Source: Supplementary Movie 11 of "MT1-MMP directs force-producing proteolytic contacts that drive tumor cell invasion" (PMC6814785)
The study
The authors film MDA-MB-231 human breast cancer cells in contact with fibrillar type I collagen and study invadopodia, actin-based cell-matrix contacts that carry the matrix-cutting protease MT1-MMP. They ask how these contacts are organised and how they act on collagen fibres.

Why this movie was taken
It is the drug-treated counterpart of a movie of an untreated cell in the same kind of gel. The cell is embedded in a 3D collagen gel, with HGF in the medium, and treated with GM6001, an inhibitor of matrix metalloproteinases. Green is Tks5-GFP, a stably expressed invadopodia scaffold protein; magenta is Alexa Fluor 647-labelled collagen. Left panel: both channels merged; right panel: Tks5-GFP alone. The asterisk marks the nucleus position, seen as an area without GFP signal. Spinning-disk confocal stacks were taken every 10 min; the printed clock (h:min) runs from 00:00 to 13:00. Scale bar 10 µm.

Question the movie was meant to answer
When matrix metalloproteinases are inhibited, how do the cell, its Tks5-GFP signal and the surrounding collagen behave over time?

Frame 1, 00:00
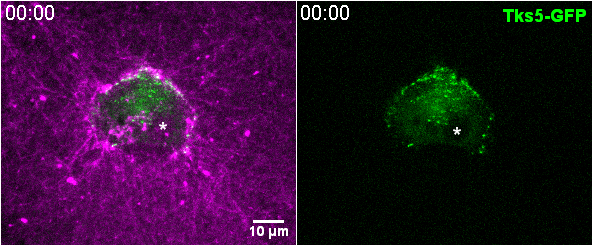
This is a breast cancer cell confined in a mesh of type I collagen, which it can pass through by squeezing through pores, pulling fibres aside or cutting them. From other work, Tks5 docks on phosphoinositide-rich membrane, is phosphorylated by Src and helps recruit the machinery for Arp2/3-driven actin assembly (PMC7480108). MT1-MMP delivered to these sites cleaves the touching fibre, and HGF acting through Met promotes invasion. GM6001 blocks the catalytic zinc of metalloproteinases, so it should stop cutting without directly removing the scaffold or the actin. The experiment therefore asks what invadopodia and the cell can still do to collagen when proteolysis is off.

At the start, the cell is broad and dome-shaped, about 35 µm across, with no long protrusion. It has already assembled Tks5 at its surface: dots and short linear stretches trace the domed margin and line up with dense collagen, consistent with contacts forming along fibres. A diffuse pool with scattered puncta fills the cytoplasm beside the nucleus, perhaps including contacts above or below it. Fibres radiate from the cell edge, suggesting it is already pulling on the matrix. Collagen within the cell outline may be internalised or may simply overlap it. One frame cannot show force or movement.

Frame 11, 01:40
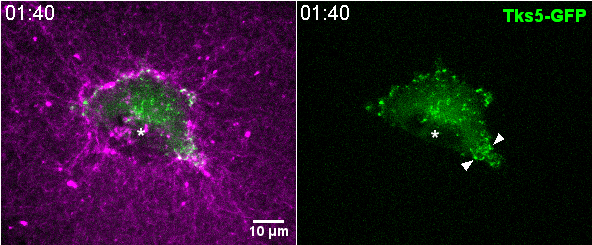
With metalloproteinases blocked, the cell still assembles Tks5 contacts and probes the gel, but its protrusions do not become a path forward. A corner pushes out beside the nucleus by 00:20 to 00:30, and by 00:50 it ends in a small knob with Tks5 clustered on its flanks and tip (arrowheads). The knob pulls back to a blunt edge by 01:20, then extends again, larger and richer in Tks5, by 01:40. The opposite end also extends and withdraws, and at 00:50 to 01:00 it leaves its collagen-lined pocket standing. It then re-extends, and by 01:30 to 01:40 it carries Tks5 dots several micrometres past the collagen wall, so the cell is trying both ends together.

Tks5 recruitment therefore does not require proteolysis here. The paired clusters probably mark contacts gripping fibres around a narrow pore, with Arp2/3 actin pushing outward and myosin driving retraction, though neither is imaged. The nucleus shifts back and forth by several micrometres without entering a protrusion. The surrounding fibres largely keep their arrangement, and no cleared track appears, consistent with uncut collagen resisting the cell.

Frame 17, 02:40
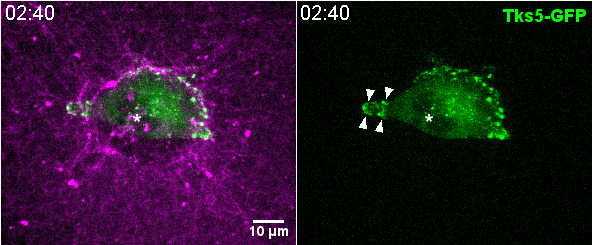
The cell holds two opposite exits at once before giving up the first. Up to 02:10 it builds up the first corner, and Tks5 accumulates along that whole side. Meanwhile the opposite end, already past the collagen wall at 01:40, keeps a small Tks5-tipped knob there; it pulls back briefly at 02:00 and is out again by 02:10. Only by 02:20 does the first corner withdraw into a broad, Tks5-lined edge. By 02:40 Tks5 clusters flank the remaining knob at its tip and neck (arrowheads), probably where membrane presses on fibres around a pore. The nucleus marker shifts about 8 µm back toward the knob but stays in the cell body, suggesting that the uncut opening is too tight for it.

At 02:00 the upper margin pulls off its collagen lining and loses most of its Tks5 dots; it refills the still-standing pocket by 02:30 and the dots return. This fits contact-dependent assembly within tens of minutes. As a Tks5-dotted bud pokes through this wall at 02:30 to 02:40, the wall shifts almost 2 µm outward, so the cell can displace collagen it is not expected to cut. No lasting clearance appears.

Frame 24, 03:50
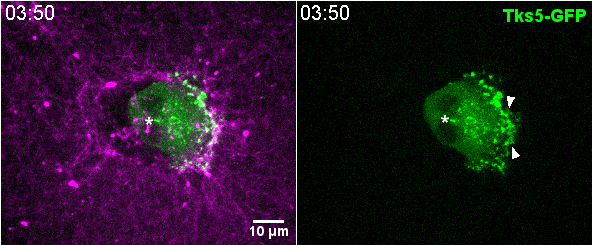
The cell gives up its second exit and polarises the other way, building a Tks5-rich front and a smooth, Tks5-poor rear. The paired contacts around the knob last until 02:50, but the knob shrinks by 03:20 and the whole end rounds up by 03:40. Meanwhile the opposite corner withdraws at 02:50 to 03:00, then that side re-extends as a broad face studded with Tks5. The bud through the upper wall, gripped by paired clusters at 03:20, is also lost. The wall is bowed about 2.5 µm outward at 03:00 and settles to within about 1 µm of its starting place by 03:50, as expected for fibres displaced elastically and not cut.

The rear retreats much further than the front advances, so the cell is mostly shortening within space it already occupied. Actomyosin contraction probably drives this while front contacts anchor the cell. Two round GFP-poor areas now flank the nucleus marker, perhaps nuclear lobes, two nuclei, or a nucleus beside a vacuole. They move about 4 and 8 µm with the body but enter no narrow protrusion.

The vacated pocket keeps its collagen wall, consistent with blocked proteolysis. Some collagen clumps stay behind in it, so they were outside the cell, not internalised. Brighter collagen along the new front may be fibres pulled in or pressed together.

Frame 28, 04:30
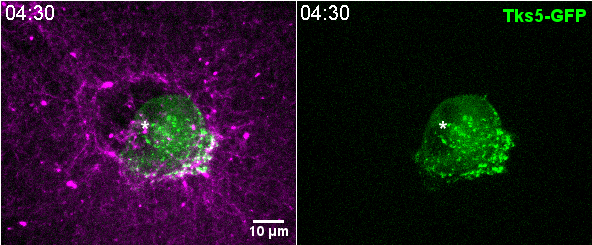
The cell abandons a third exit and turns its contact-rich front toward the lower wall of its pocket. A broad bud pushes out between flanking Tks5 clusters by 04:00. By 04:10 these form arcs and a ring a few micrometres across (arrowheads), and small rings persist at 04:20. They are probably contacts curving along fibres that frame pores, or collars around buds seen end-on. By 04:30 the rings have broken up and the front is blunter.

Tks5 dots disappear from the upper margin as it withdraws about 5 µm from the collagen, whose wall has by now sprung back to its starting position. Meanwhile the lower side flattens and spreads, building a Tks5 row along bright collagen. Contacts thus seem to turn over with adhesion while the cell redirects protrusion and contraction.

Bright collagen appears along the new lower contact face. The fibres could be pulled in or compressed by the advancing edge, and focus could contribute. The two GFP-poor areas beside the nucleus marker stay near the rear, now side by side along it, and the enlarged empty space is vacated pocket, not a newly cut track.

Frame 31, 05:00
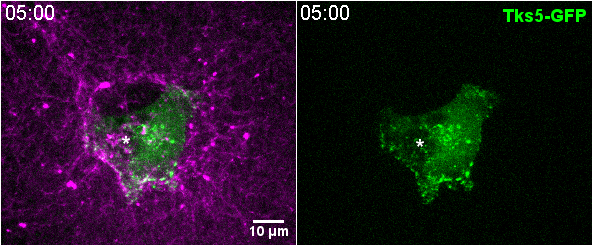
The cell dismantles its single front and becomes multipolar, spreading back into the pocket it had emptied. At 04:40 the old front's Tks5 contacts condense into a dense patch at the edge, probably bunched as that side retracts, and by 04:50 the patch is gone, leaving a smoother margin. Contacts can therefore disassemble within about 10 minutes without metalloproteinase activity.

Meanwhile a Tks5-dotted leg grows from the base, a broad arm re-extends beside the nucleus to the old pocket wall, and by 05:00 another reaches the upper collagen. The edge between these arms curves inward across the empty space, as expected for contractile cortex held at both ends. A Tks5-rich bar persists between the basal leg and a smaller prong, perhaps where an uncut fibre holds the membrane back.

The marked GFP-poor area shifts about 8 µm toward the refilled wall, mostly by 04:40, and its neighbour only about 4 µm, so the pair turns as the cell changes direction; neither enters an arm. Collagen brightness fades at the abandoned front and sharpens along the newly contacted side. This supports reversible deformation of fibres, by pulling or pushing, while the pocket wall still stands.

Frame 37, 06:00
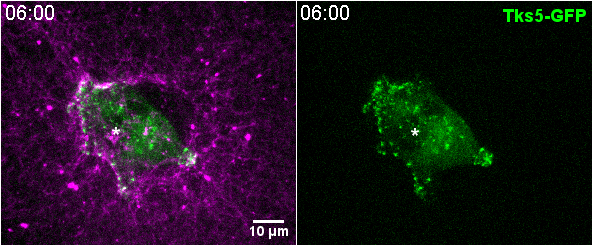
The cell tries another exit, loses it, and redistributes its grip around the pocket. By 05:10 to 05:20 the upper arm pushes past the collagen wall, studded with Tks5, but it thins to a Tks5-lined strand by 05:40 and is gone by 05:50. The Tks5 bar beside the basal leg vanishes at 05:10, when the smaller prong has retracted, and returns in nearly the same place at 05:20 as the margin re-extends, supporting a persistent fibre there as a template for contacts.

From 05:20 the side beside the nucleus refills the old pocket corner and gathers dense Tks5 dots against its wall. While it does so, a collagen strand brightens outward from this corner, and a collagen clump about 20 µm beyond the cell shifts roughly 1.5 µm toward it, as expected if the contacts pull. A new knob emerges at the opposite end and by 06:00 has shortened into a compact Tks5 cluster coinciding with bright collagen, probably a gripped or bundled fibre site. The smooth, Tks5-poor edge between these anchors leaves a fresh gap, suggesting cortical tension.

The nucleus shifts only about 4 µm, entering no arm. The pocket wall remains, so contacts appear to grip and deform collagen locally without opening a lasting path.

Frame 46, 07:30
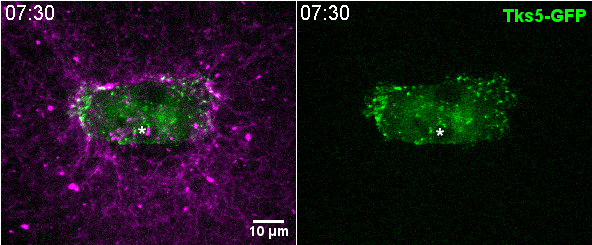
The cell loses three grips in turn and ends stretched between two opposite walls of the same pocket. By 06:20 the knob has withdrawn, leaving a smooth, Tks5-poor side. At the refilled corner a Tks5-dense tip then pushes through the wall at 06:20 to 06:40 and is pulled back by 06:50. The basal leg widens, and Tks5 forms a crescent and then a crown of dots around its end by 06:30. An upper arm studded with Tks5 protrudes by 06:40, bowing the upper wall 1 to 2 µm outward, then spreads along it and reaches the far wall by 07:20 while the leg narrows.

Within the next 10 minutes the leg retracts about 20 µm and its Tks5 clusters disappear, leaving a flat, smooth base. The speed suggests contacts released under actomyosin tension. In the same interval the marked GFP-poor area beside the leg jumps about 8 µm away and its neighbour about 3 µm, as expected if the nucleus was mechanically coupled to that pull.

Tks5 now concentrates at both ends, beside bright collagen. Where the leg had been, collagen is as dense as beside it and no hole remains. The leg therefore had slipped between fibres or displaced them, consistent with blocked cutting.

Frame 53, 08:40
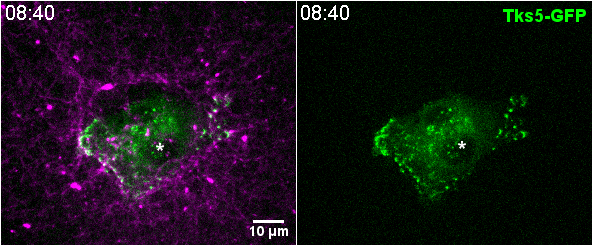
The cell breaks its two-ended stretch and sends a leg back into the basal space it had given up, so protrusion keeps cycling through territory already explored. Until 07:50 it stays slung between opposite walls, with Tks5 packed at both ends and smooth, probably tensed, margins between them. The lower margin bulges from 08:00, and by 08:30 a pointed leg has grown. A continuous row of Tks5 dots follows its flank beside bright collagen, supporting contact-guided assembly along fibres.

Meanwhile the upper margin peels away, and by 08:40 the end beside the row contracts to a Tks5 crescent. At the opposite wall the body retreats but Tks5 clusters hold their place, nearly detached. Thin, dim cytoplasm probably still tethers them, although shed adhesive membrane is possible.

The two GFP-poor areas beside the nucleus marker each move about 9 µm toward the base, but to opposite sides, so the pair turns by roughly 45° as the cell swings from its two-ended stretch to the new leg. Both remain within the broad body. Collagen walls outlast the withdrawal, with no new track evident.

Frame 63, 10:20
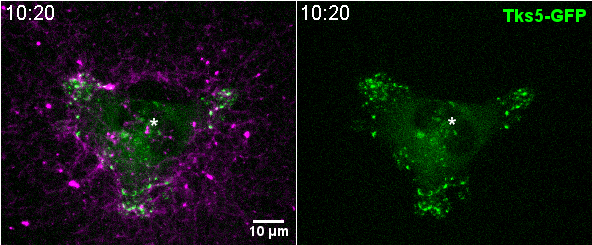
The cell refills nearly its whole pocket, then pulls into three anchored arms, so it is still changing grip rather than leaving. Its projected area grows from about 1,250 to 1,500 µm² by 09:30. By 09:00 the upper margin has returned to its collagen wall and cytoplasm again joins the nearly detached Tks5 clusters, favouring a retained tether over shed membrane. At 09:30 Tks5 dots line most of the periphery, as expected if contacts form wherever membrane meets fibres.

Buds push past the wall. The one beside a bright collagen clump grows into a Tks5-rich knob by 10:00, with small collagen clumps outside that corner drawn about 1 to 2 µm toward the cell. The upper bud bows its wall about 2 µm outward by 09:20, then is lost by 10:20, and the wall springs back. That margin recoils, leaving smooth, Tks5-poor edges between three contact-rich ends, probably under actomyosin tension. A Tks5 line recurs across the basal leg, consistent with a persistent fibre.

The nucleus marker shifts about 8 µm, but the two GFP-poor areas it lies between move only about 3 µm each, so most of that shift is marker placement; neither area enters an arm. The exposed upper wall still stands.

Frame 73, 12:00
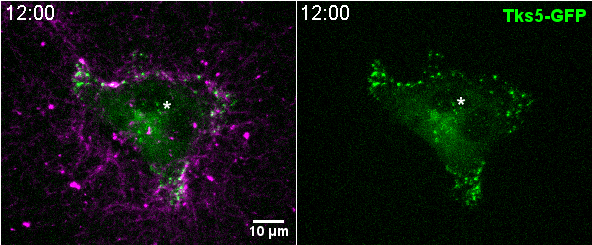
The cell moves its grip around the pocket again, replacing anchors instead of leaving. The arm opposite the collagen clump thins and the body recoils, nearly stranding its Tks5 cluster by 10:50. That cluster fades by 11:10, but the cell then re-extends there as a broad, Tks5-dotted face. Its upper margin also refills the empty space up to the standing wall, bows it about 1.5 to 2 µm outward, and by 11:30 assembles a Tks5 row along it. A bud carrying faint dots pokes past the wall by 11:40 and has shrunk by 12:00. Beside the clump, the knob holds and outer collagen stays displaced about 2 µm toward the cell, suggesting sustained pull.

The basal leg hands over its anchor. Contacts shrink to a compact tip by 10:50, while from 11:30 a new row forms on one flank. By 12:00 the old tip is gone, and Tks5 packs about 11 µm away along newly bright collagen, probably fibres gathered by the new grip. The opposite margin withdraws smooth and Tks5-poor, likely under actomyosin tension.

Both GFP-poor areas beside the nucleus marker shift 5 to 8 µm toward the re-extended face, but they stay in the body, and no cleared track appears.

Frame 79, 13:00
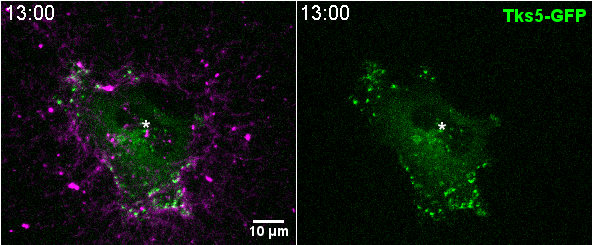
The cell spends its last hour moving its grip to the base again, still without leaving. The basal leg widens from about 12 to over 20 µm but advances only about 5 µm. Tks5 dots spread from its compact tip along the base and, by 12:50, up the newly extended flank beside collagen. A small Tks5 loop on the other flank at 13:00 may be a contact curving round a fibre or bud.

The arm beside the collagen clump condenses at 12:20, then re-spreads. The opposite face thins to a Tks5-tipped tether by 12:50 and has withdrawn about 10 µm by 13:00, losing most of its clusters, probably under actomyosin tension. The upper margin also peels away, exposing its standing collagen wall, which relaxes to within about 1 µm of its starting place.

Both GFP-poor areas beside the nucleus marker move together, about 6 to 9 µm toward the base and the clump side, so the nucleus probably moves with the body; neither enters an arm.

Over 13 hours, Tks5 contacts keep assembling and deforming collagen locally, without a lasting cleared track. Attributing the confinement to blocked proteolysis requires comparison with the untreated cell.

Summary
This cancer cell grips collagen through Tks5-scaffolded contacts, pushes buds between fibres, probably by Arp2/3 actin assembly, and withdraws them, probably by myosin contraction. With metalloproteinases inhibited, it repeats this cycle for 13 hours without leaving its pocket: its centre never strays more than about 14 µm. At 00:00 it fills the pocket, with Tks5 along its collagen-lined margin. Tks5-flanked knobs push out at opposite ends, both present from 01:30 to 02:10, then fail. By 03:50 the cell has a contact-rich front and a smooth rear that has vacated a standing collagen wall. It spreads back by 05:00, loses another exit by 05:50, and grips several sites at 06:00. A basal leg retracts about 20 µm between 07:20 and 07:30, leaving no hole, then regrows by 08:40. The cell spreads over most of the pocket at 09:30 and by 13:00 has shifted its grip to a widened base. Contacts line most membrane that meets collagen and can vanish within 10 minutes to tens of minutes. Two GFP-poor areas beside the nucleus marker move and turn with the cell but enter no narrow arm.

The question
The movie answers descriptively, but only partly as to cause. With the inhibitor present, the cell stays motile yet confined, extending and losing protrusions (01:40, 03:50, 06:00, 08:40). Tks5 still assembles into dots, rows, arcs and rings at collagen contacts (04:10, 06:00, 13:00), so recruitment and turnover continue. Collagen is displaced by 1 to 3 µm: the upper wall bows outward under buds and springs back (03:00, 09:20), while clumps beyond one gripped corner shift toward the cell (05:30 and from 10:00). Vacated walls stand (03:50, 08:40), and no lasting cleared track appears. The untreated counterpart moves about 80 µm through its gel in 4 hours, with longer Tks5 bars across its body, so the contrast fits a need for proteolysis. These are single cells, however, and in another study GM6001 slowed invasion of such cells about twofold, and only in small-pore collagen (PMC6015082). Force, cleavage and inhibitor efficacy are not measured. Collagen signal fades steadily from the start, so late brightening is only relative.

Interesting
First, Tks5 returns to the same places: a bar beside the basal leg vanishes at 05:10, returns at 05:20, and a similar line recurs by 10:20. A persistent fibre may template contacts. Confidence is moderate; faster imaging with fibre tracking, or laser-cutting that fibre, would test it.

Second, Tks5 clusters can outlast withdrawal of the cell body (08:40), and cytoplasm rejoins them by 09:00. Retained tethers could guide re-extension into explored space. I am fairly confident of the persistence, but not of the guidance. A membrane marker would show continuity, and severing the tether would test whether return fails.

Third, the upper wall repeatedly moves about 2 µm outward as buds push through it (around 03:00, 06:50, 09:20 and 11:20), and each time largely springs back. Uncut fibres may act as springs that store the push and help return the bud. I am confident of the displacement, but not of its role. Tks5 contacts could push the wall, or the bud could drag it. Arp2/3 or myosin inhibition with fibre tracking would separate these, and the same measurement with proteolysis on would show whether the recoil disappears.

